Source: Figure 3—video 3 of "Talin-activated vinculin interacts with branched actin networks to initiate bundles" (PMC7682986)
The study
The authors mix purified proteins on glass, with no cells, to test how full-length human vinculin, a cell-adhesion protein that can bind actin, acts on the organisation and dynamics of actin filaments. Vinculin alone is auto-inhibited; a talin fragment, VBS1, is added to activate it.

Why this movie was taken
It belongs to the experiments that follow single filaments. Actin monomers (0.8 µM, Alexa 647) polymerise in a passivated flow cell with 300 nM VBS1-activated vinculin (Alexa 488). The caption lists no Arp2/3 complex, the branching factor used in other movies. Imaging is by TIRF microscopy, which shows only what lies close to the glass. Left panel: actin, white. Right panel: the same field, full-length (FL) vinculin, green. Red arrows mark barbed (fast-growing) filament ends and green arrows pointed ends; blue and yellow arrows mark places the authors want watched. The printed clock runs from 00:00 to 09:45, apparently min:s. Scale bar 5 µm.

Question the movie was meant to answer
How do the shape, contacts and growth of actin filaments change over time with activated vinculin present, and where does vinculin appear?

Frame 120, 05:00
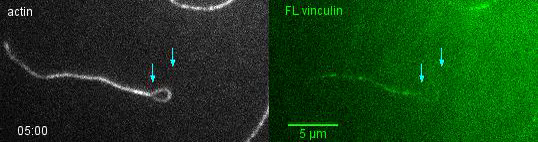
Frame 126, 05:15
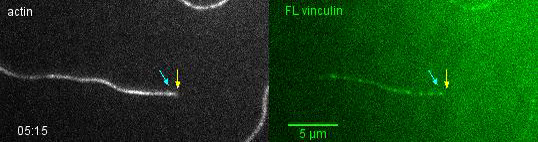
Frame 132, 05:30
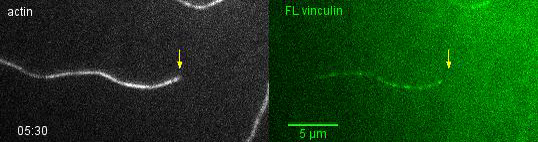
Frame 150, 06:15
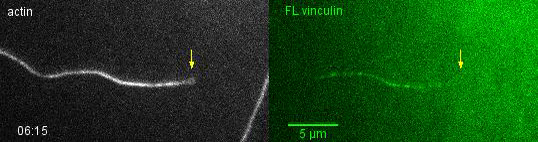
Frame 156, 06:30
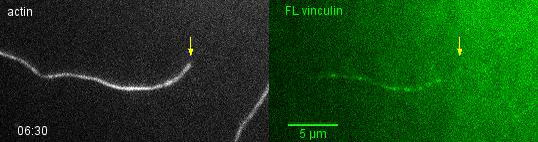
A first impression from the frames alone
One loop break cannot supply both new growing ends, so a filament probably starts or docks at the strained junction. The frames show extra actin brightness just behind the junction at 05:00, with the loop still closed. The edge at the junction stays put, while the other edge runs toward the pointed end from 05:30 to 09:15 at about 1.5 µm per minute. The free tip also lengthens from about 05:30. A single severing event leaves one new barbed end and one new pointed end (established). If that barbed end drives the free tip, the third strand needs another barbed end, facing the other way. Inference: either a short filament docked at the junction, or actin nucleated there, or the loop broke twice. Vinculin tails have been reported to nucleate actin in some conditions, but nothing here shows nucleation. The timing and the sharp start at the junction are not explained by the background.

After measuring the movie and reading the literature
A passing actin filament joined a looped pair
In one filmed event, a third, already-grown actin filament appears to have stuck beside a tightening loop just before the loop broke, and then kept growing along the pair, a kind of capture the same authors show elsewhere.

This rests on one event in one movie, sampled every 15 s. The arrival was not caught, and no label reads filament direction.

The observation is real. Actin grows mainly at its barbed end, so edge speed suggests direction. Behind the loop the stem gains one strand's worth of actin, first at 05:00 with the loop still closed. One edge stays 98 px from the original pointed end. The other runs towards that pointed end at 1.36 ± 0.08 µm/min (robust slope 1.43), close to the free tip's 1.51 ± 0.04 and the original barbed end's about 1.48.

The reader's bookkeeping holds. The free tip and the two-to-one-strand step at 126 px are the two ends expected from one break. The loop outline, 46-49 px, is nearly used up by two arms of 21-22 px, and the third strand predates the visible break.

"Starts or docks at the strained junction" divides. Docking fits best. The strand was 1.3 µm long at first sight and 0 in all 4 preceding frames, where synthetic strands of 0.4 µm or longer were recovered every time; 0 of 88 ordinary frame-to-frame changes were as large. Steady growth in view would have shown 0.6-1 µm in the two frames before. Its fixed end lies 0.6-0.7 µm behind the junction. A second strand entered from the left, away from any loop, and grew the other way at about 1.2 µm/min. So of two added strands, one began near the junction.

Against my reading: the nearness to the junction would be about a 7% coincidence; the extrapolated birth time, near 04:00, allows a filament made nearby but hidden above the imaged layer; the 04:45 spur is 5 µm from the final site; and vinculin signal cannot separate the two routes.

The paper describes this movie as breakage with release of a dynamic barbed end, and the passages read do not mention the extra strands. It does show the class of event: mobile filaments and branched networks captured by vinculin bundles. I found at least two abrupt gains on one bundle in Figure 4-video 3, without a loop. It also reports no activation of polymerisation by vinculin, and later work finds that activated vinculin mutants do not nucleate unless talin's own actin-binding domain is exposed.

I commit to capture of a pre-grown filament, about 80%; nucleation near the junction about 7%. Whether the newcomer helped snap the loop is untested. The finding is sound but ordinary.

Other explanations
1. Nucleation at the strained junction, about 7%. For: one fixed end close to the junction; vinculin tail can nucleate. Against: 1.3 µm long at first sight with 0 px in 4 of 4 frames before; fixed end 0.6-0.7 µm behind the junction; the paper measured no activation of polymerisation by its vinculin; PMC11532549 reports that activated vinculin mutants bind and cap but do not nucleate without talin's ABD1. Not excluded if growth was outside the TIRF layer.

2. Loop broke twice, fragment on stem, about 3%. Against: strand present before the visible break; little or no loop contour left over.

3. Single break, one arm folded back, about 2%. Against: same timing; both arms lie forward to u = 126-127.

4. Dip towards the glass, bleaching or display scaling, about 4%. Against: strand-sized step; one edge fixed for over 4 min while the other runs at barbed-end speed; 0 of 88 null gains as large.

5. Third strand continuous with the growing tip, about 2%. Against: separate steps at u = 98 and u = 126 with a two-strand stretch between.

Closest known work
Nearest: PMC7682986 (opened, passages and figures), the source paper, Figure 4-supplements 2 and 3: the same capture of mobile filaments or networks by vinculin bundles, with sudden gain and ordinary elongation. Differs: pre-formed bundles after a wash, two colours, no loop. Left as new: one capture beside a hairpin within about 15-30 s before the break is first seen, and the fact that the brightening is not made by the break.

PMC7682986, Figure 3-supplement 2B: mixed-polarity pair growing in opposite directions. Differs: no third strand or break described.

PMC11532549 (opened in passages): nucleation, transient capping and release by talin-vinculin, complexes near pointed ends. Differs: needs talin ABD1; active vinculin with ABD1-masked talin does not nucleate.

PMC9479110 (abstract opening only): fascin bundling during elongation. PMC10111394 (abstract opening only): review of actin bending.

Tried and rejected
Free step fit without reference subtraction locked onto fixed labelling texture; replaced by a reference-subtracted fit. Worry that early junction spots in the reference hid a slow onset: re-run with reference 4:00-4:45, leave-one-out, and the onset stayed abrupt. Growth from the 3:00-3:45 junction spots: rejected, as they did not lengthen and had faded at 4:00. Tracing failed at 2:30 (outside the reference) and at 9:30 (left out of the tip fit). Vinculin rose at u 84-98 (153 ± 8 to 210 ± 6), against 109 to 113 at u 50-70, but the spots there predate the strand, so this cannot separate docking from nucleation. In Figure 4-video 3 a text overlay made a false bright column in the kymograph; it was masked before counting.

